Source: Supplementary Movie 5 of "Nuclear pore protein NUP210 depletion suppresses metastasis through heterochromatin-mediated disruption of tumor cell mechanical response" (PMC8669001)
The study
The authors deplete NUP210 in mouse and human breast cancer cells and test what this does to chromatin, gene expression, adhesion, migration, the response to mechanical cues, and metastasis in mice.

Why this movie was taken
It is the control half of a pair. 6DT1 mouse mammary tumour cells carrying a control shRNA (sh-Ctrl, NUP210 not depleted) stably express a two-colour reporter: F-tractin-mRuby (red) marks F-actin, and mTurquoise-MLC2 (cyan) marks myosin light chain 2 of myosin II; overlap looks white. Cells sit on type I collagen. They were given 1 µM cytochalasin D, which blocks actin polymerization, for 1 h; the drug was then washed out and imaging continued for about 15 h. Single panel, Airyscan microscope, 60 frames about 15 min apart; printed clock 0:00:00 to 14:42:57 (h:min:s). Time zero is probably at or just after washout, but this is not stated. Scale bar 5 µm.

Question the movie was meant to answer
In control cells, how are F-actin and myosin II arranged over the hours after cytochalasin D treatment, and where do the two signals lie relative to each other?

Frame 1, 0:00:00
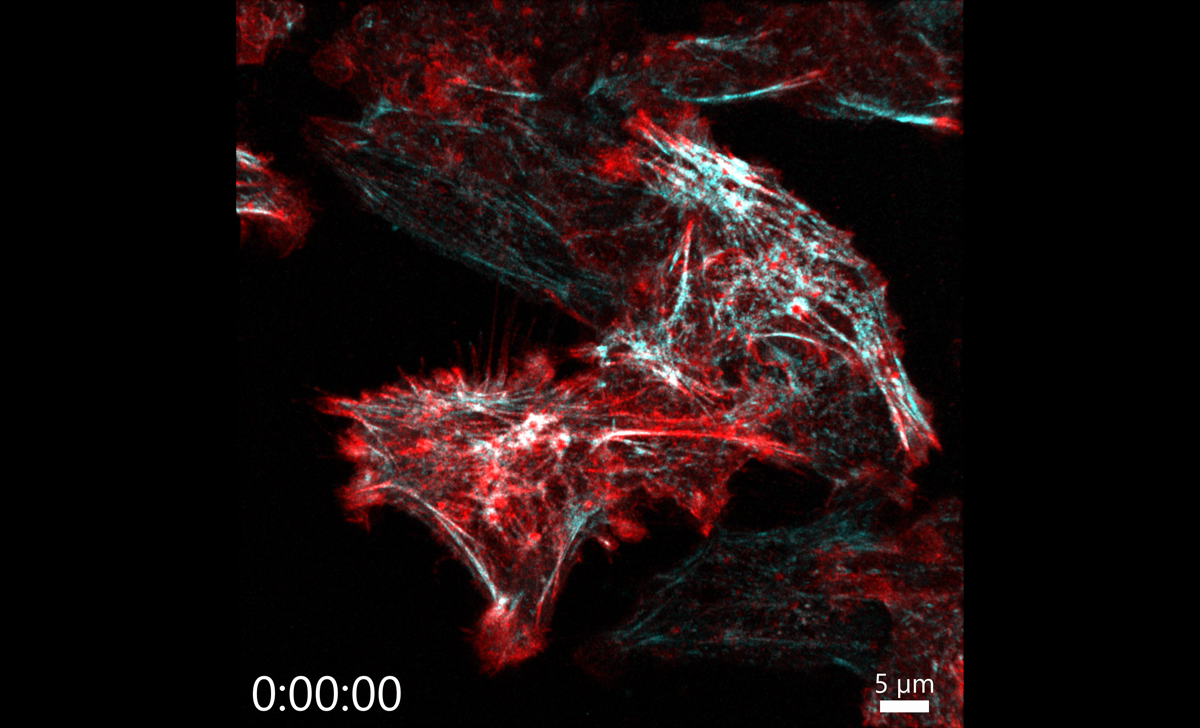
These 6DT1 tumour cells hold their shape through actomyosin: actin filaments polymerize at the edge to push the membrane out, while bipolar myosin II filaments pull on antiparallel actin in bundles anchored, in adherent cells generally, through integrin adhesions to the collagen. Cytochalasin D caps barbed ends, so the network normally breaks up and collapses into foci; removing it lets polymerization resume. The movie asks how F-actin and MLC2 are arranged afterwards when NUP210 is present.

The cells are already spread and contractile. MLC2 lies along F-actin in long bundles through the cell bodies, and in inward-curving cables that span concave edges between attached corners, the shape expected of an edge under tension. Myosin drops out towards the periphery: ruffled edges, the tips of corners and bundles, and thin spikes between neighbours are mostly F-actin alone. The spikes could be filopodia or retraction fibres. Compact actin clumps in the cell centres, some overlapping MLC2, may be leftovers of drug-induced collapse.

So much order at time zero suggests that the drug left many bundles intact or that recovery had begun; without a pre-drug frame, I can't separate these. Neighbours differ in brightness and in the balance of the two signals, probably partly from uneven reporter expression.

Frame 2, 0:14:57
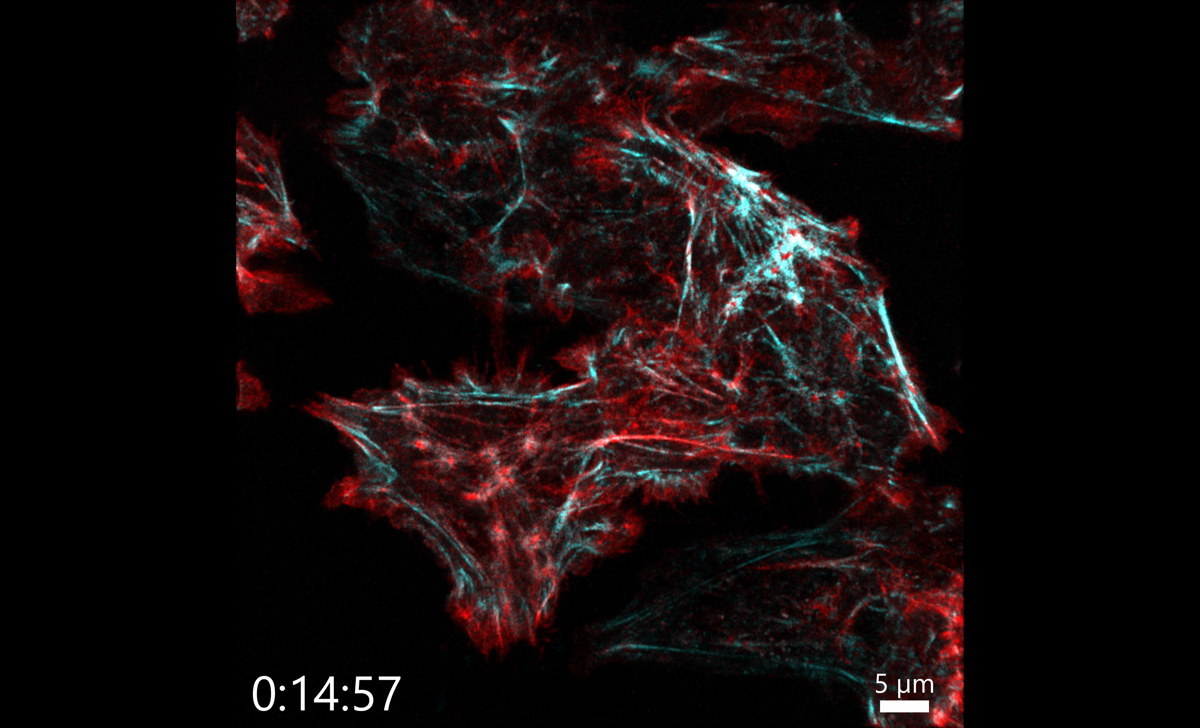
Within 15 minutes the cells are reorganizing actomyosin from clumps and loose meshwork into defined tension-bearing bundles, consistent with polymerization having resumed. In the central cell, the dense actin and MLC2 clumps shrink to a few smaller foci, while the loose bundles along its upper edge become a long, sharp cable running between corners. Filaments freed from the clumps may feed this, though a small focus shift could also dim them.

The same cell shows how the two proteins divide the work: its lower margin now has a fringe of F-actin, with MLC2 in a band just behind it. In other spreading cells, such zoning arises as actin assembles at the front, flows inward and is gathered by myosin into arcs; the flow itself is not resolved here. Its lower foot has broadened into roughly parallel bundles.

In the bright neighbour, MLC2 has condensed from a broad mesh into a branched knot plus a taut edge cable, probably through contraction, so remodelling is not simply dispersal.

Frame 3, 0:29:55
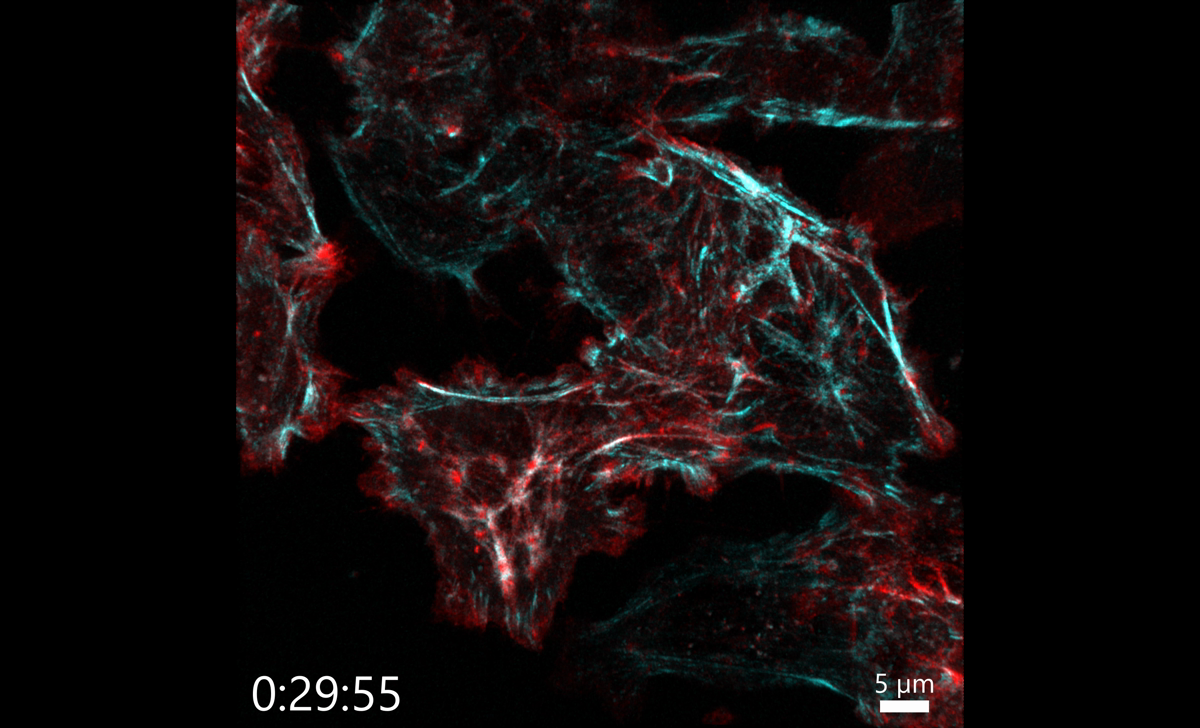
The cells now pair protrusion with contraction, and MLC2 marks which edges are doing which. The left-hand cell spreads several micrometres across open collagen to reach the central cell's corner, probably through renewed actin assembly: its leading tips are F-actin-rich, with MLC2 bundles behind them. The upper neighbour instead pulls back. Its lower margin becomes smooth, MLC2-lined arcs meeting at a point, and the F-actin strand that bridged to the central cell is gone, as if a tether had retracted or broken.

In the central cell, paired strands along the upper edge give way to one thick curved cable, probably by merging under tension. Along its left flank, the long cables break into short pieces while a ruffled F-actin margin fills the concavity, suggesting local tension release. Its central clumps now form a branched actomyosin bundle reaching into the foot, so they were probably reorganized rather than simply dismantled, as I suggested earlier.

In the bright neighbour, star-like MLC2 arrays now accompany the thinner knot.

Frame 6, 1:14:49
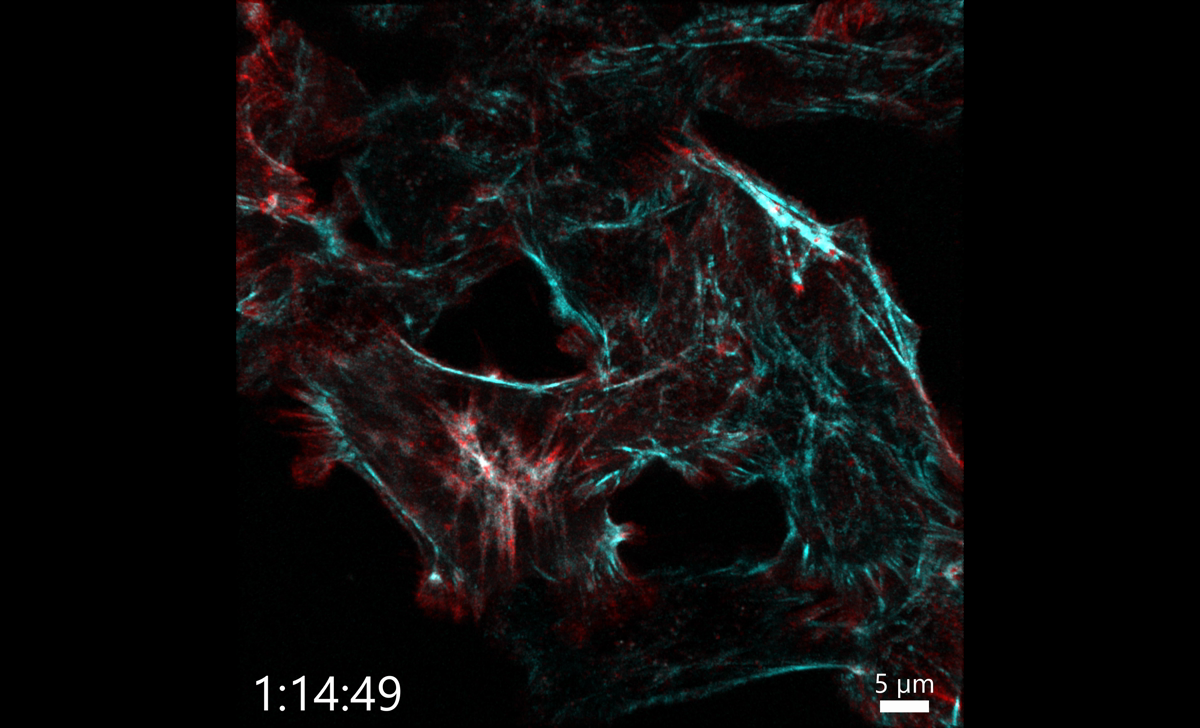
The cells are joining into a sheet and switching their free edges from ruffles to MLC2-lined cables. The left-hand cell first withdraws from the central cell's corner behind an MLC2-lined edge, then returns with an F-actin-rich front by 0:59. It keeps contact higher up but draws its lower lobe away by 1:14, leaving the corner with short MLC2 bundles and F-actin spikes, possibly retraction fibres. As it returned, the central cell's left flank quickly lost its ruffles and formed a cable running down to the foot, so the tension release I suggested there was brief. Contact may have given the cable a new anchor, or stimulated myosin through RhoA; junctions are unlabelled.

At the upper edge of the field a cell has rounded by 0:59 into a sphere about 10 µm across, covered in MLC2 puncta. This is probably mitotic rounding, though DNA is unlabelled.

The upper neighbour gathers a dense MLC2 patch at its tip, then draws it out into an edge cable. Bare collagen is now enclosed in gaps bordered largely by MLC2-rich arcs, while F-actin still leads at corners and small protrusions.

Inside the central cell, discrete clumps give way to a fanning network where both proteins overlap. In the bright neighbour, MLC2 forms a thicker outer cable, while its stars blend into a looser mesh.

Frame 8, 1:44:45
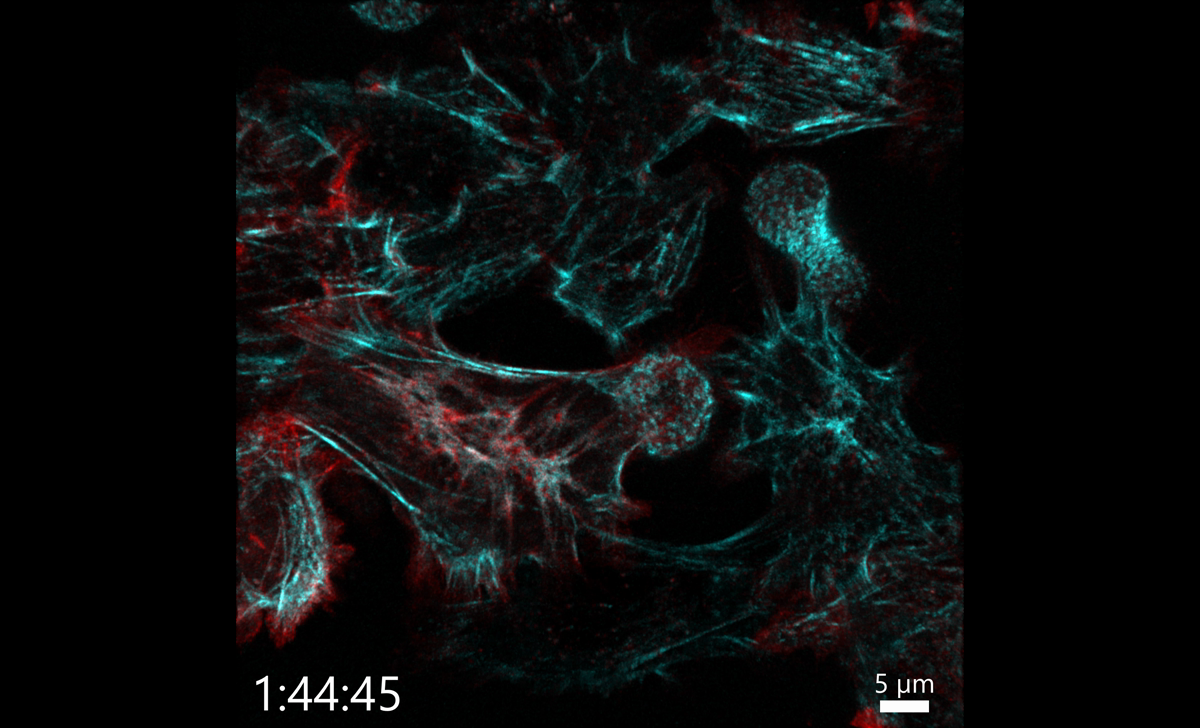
Two more cells abandon their spread shape and round up, probably to divide, which shows actomyosin moving from adhesion-anchored bundles to the cell cortex; the sphere at the upper edge of the field stays round throughout. In the bright neighbour the thick outer cable is gone by 1:29 and a sphere covered in fine MLC2 and F-actin puncta appears. By 1:44 it is two-lobed, with MLC2 concentrated at the waist, as expected of a cytokinetic furrow. DNA is unlabelled, so contraction or blebbing isn't excluded. A furrow needs new actin, so this would fit drug recovery. A second cell rounds beside the central cell. A star-bearing cell stays spread below the two-lobed one, so my "bright neighbour" was more than one cell.

Rounding opens gaps, so the sheet isn't simply closing. The central cell's upper cable persists as parallel strands.

At lower left, a cell enters as an F-actin-rich sheet nearly free of MLC2, then shows MLC2 arcs behind its ruffled edge, supporting assembly first and myosin bundling after.

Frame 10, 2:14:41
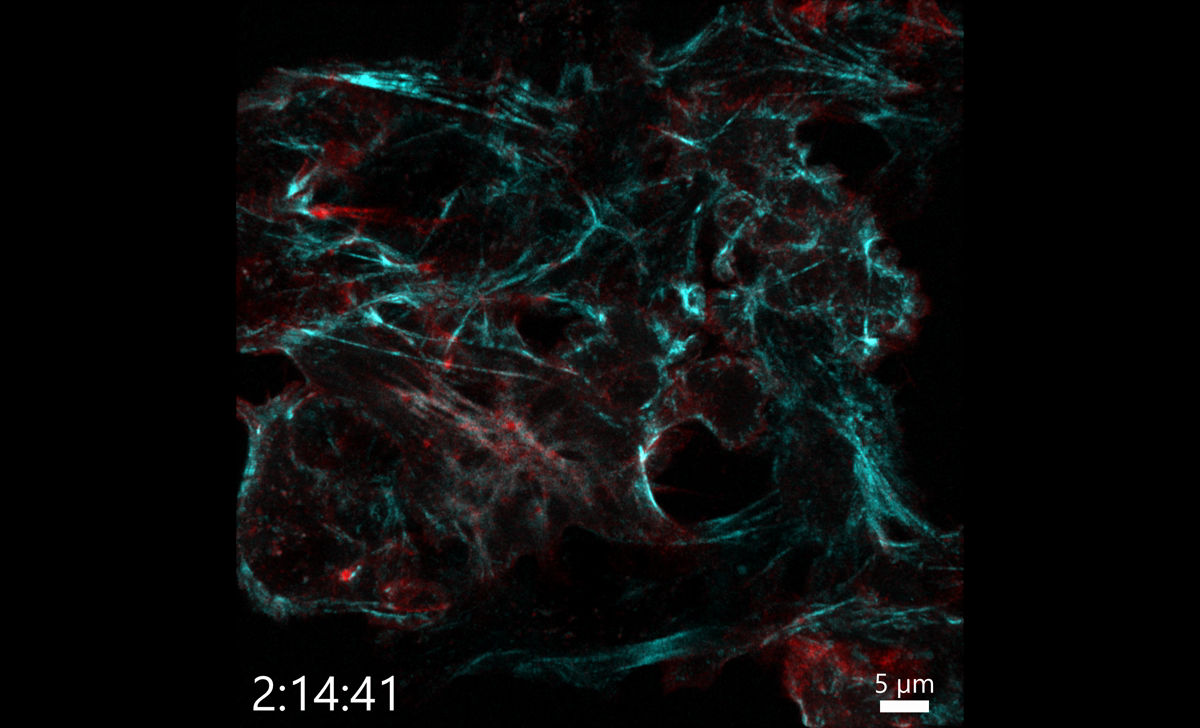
The two-lobed cell now completes what looks like division, and its two parts rebuild adherent actomyosin quickly. By 1:59 the lobes are separate, flattened outlines with MLC2 at their margins; by 2:14 they have spread with ruffled, blebbed edges, MLC2 foci and new straight cables. This makes simple contraction unlikely. The second rounded cell gives way to small blebs rimmed by both proteins, then to spread, lobed cells in the same place. That fits late cytokinesis better than death, though its furrow was not captured.

Spreading cells nearly close the gap above the central cell, whose thick upper cable thins into strands once neighbours cover that edge. The left flank loses its cable as the lower-left cell fills the concavity. That cell loses its internal arcs while spreading, then gains a smooth MLC2-lined outer edge. Cables thus seem to follow free edges: the remaining lower gap keeps a strong MLC2/F-actin arc. In the star-bearing cell, MLC2 stretches into a long bundle, probably under tension.

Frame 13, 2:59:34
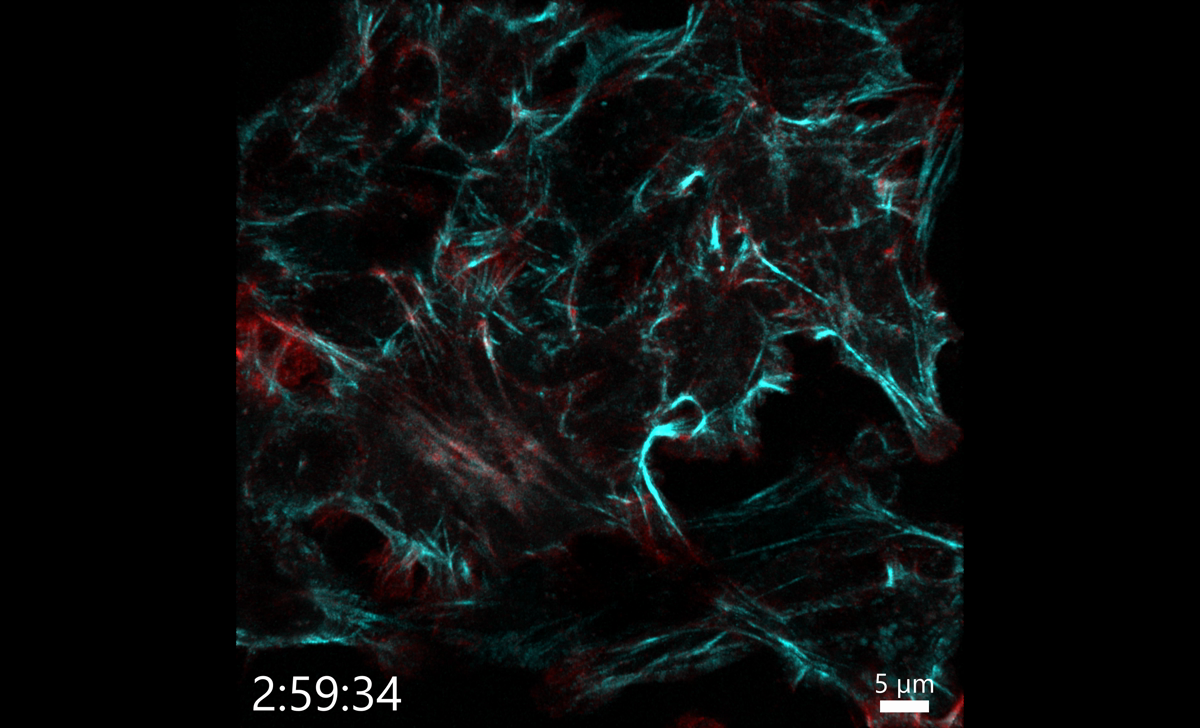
A fourth cell rounds up: within 15 minutes the star-bearing cell trades its long MLC2 bundle for a sphere covered in MLC2 puncta, with thin strands beneath it that may be retraction fibres. Mitotic rounding is likely, but the sphere then fades, leaving only small bleb-like rings by 2:59. It may have lifted out of focus or detached; no furrow is visible.

Its departure reopens the lower gap, and the bordering cells respond as free edges. A presumed daughter cell sends a foot along the gap, with an F-actin-rich tip and converging MLC2 bundles behind. Its neighbour advances an F-actin fringe backed by MLC2 ribs, while the cable beside the central cell thickens and bends sharply, probably under tension.

The upper gap, by contrast, gains an MLC2-rich rim and is closed by 2:59, when the rim is gone. This suggests purse-string contraction, perhaps aided by crawling. The central cell's fan straightens into long parallel bundles where both proteins overlap.

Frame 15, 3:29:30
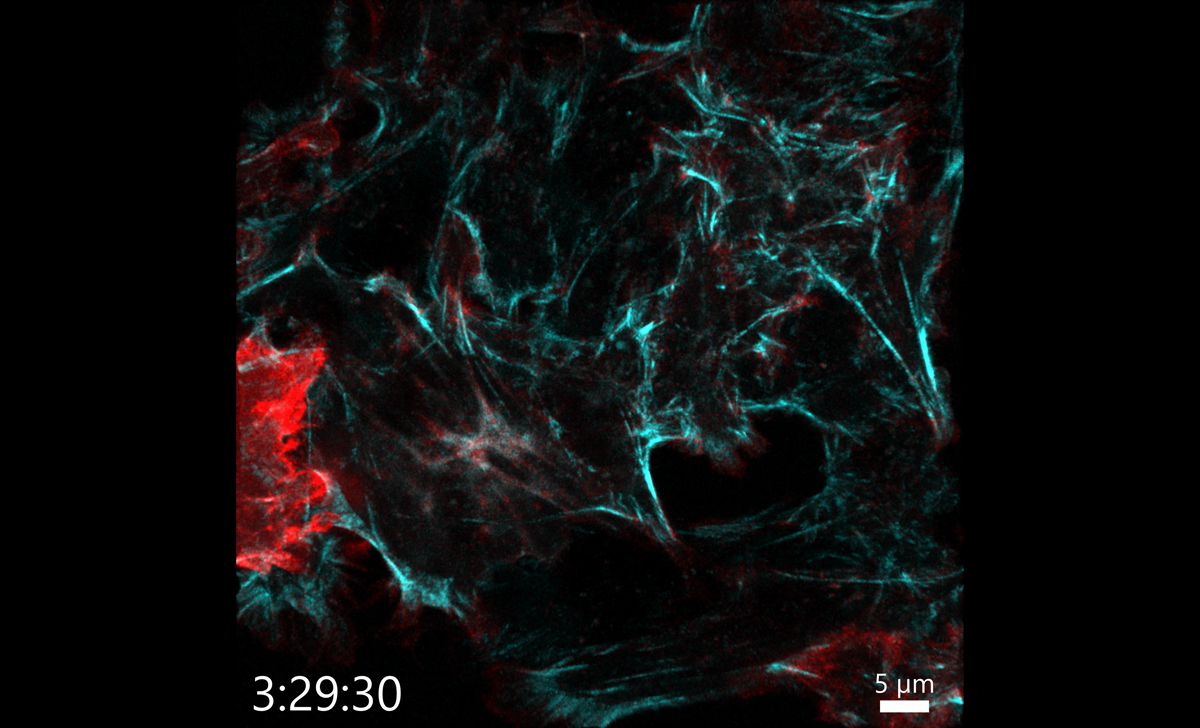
A cell with very strong F-tractin signal crawls in from the left, its lobed, ruffled front advancing roughly 7 µm between 3:14 and 3:29. Its front has little MLC2, and only thin myosin strands cross behind it. This fits protrusion driven by actin assembly, although the imbalance is probably exaggerated: the reporter has dimmed steadily in the cells imaged from the start, so this newcomer may be less bleached, or express more. Next to it, the ruffled, MLC2-rich margin of the small gap gathers into a cone, then stretches into a taut edge cable.

The central cell's parallel bundles shorten and gather by 3:29 into a star-shaped node where both proteins overlap, probably pulled in by myosin; the straight array was transient.

The lower gap shrinks from about 160 to 110 µm², nearly all of it by 3:14, and mainly on the side where an MLC2 mesh fills the place of the bleb-like rings. The rounded cell or its daughters probably respread there, so I now doubt detachment, though a neighbour could have moved in. The bent cable straightens and then thins. An F-actin fringe persists above the gap but advances only a few micrometres, so respreading is probably doing more of the closing than crawling by this fringe.

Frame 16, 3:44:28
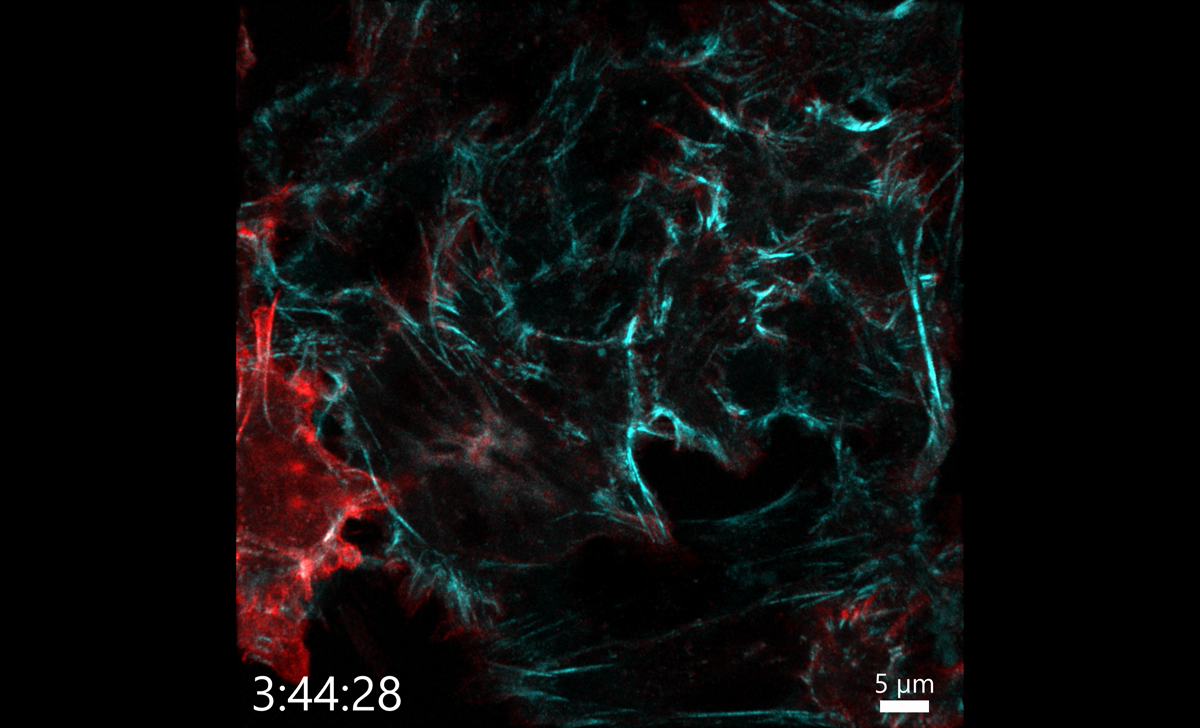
The strongly F-tractin-labelled cell shifts from broad ruffling to spreading and pulling. Its lobed front gives way to a pointed arm that reaches the central cell's flank, and the cell also extends downward, over ground where a neighbour's MLC2-rich fringe had been. Behind the arm, its concave lower edge now carries a band where MLC2 and F-actin overlap, with bleb-like lobes beside it, and straight F-actin bundles appear near its upper end. So this cell also recruits myosin to its edge once it has advanced, supporting assembly first and contraction after.

As the arm arrives, the taut cable there thins, while the foot at its lower end opens into an F-actin-tipped fan, probably as tension is released or shared with the newcomer.

At the lower gap, the F-actin fringe draws into a narrower tongue with an MLC2 arch at its base, and the gap shrinks by only about a tenth, so neither crawling nor the rim is closing it quickly. The central star persists but loosens.

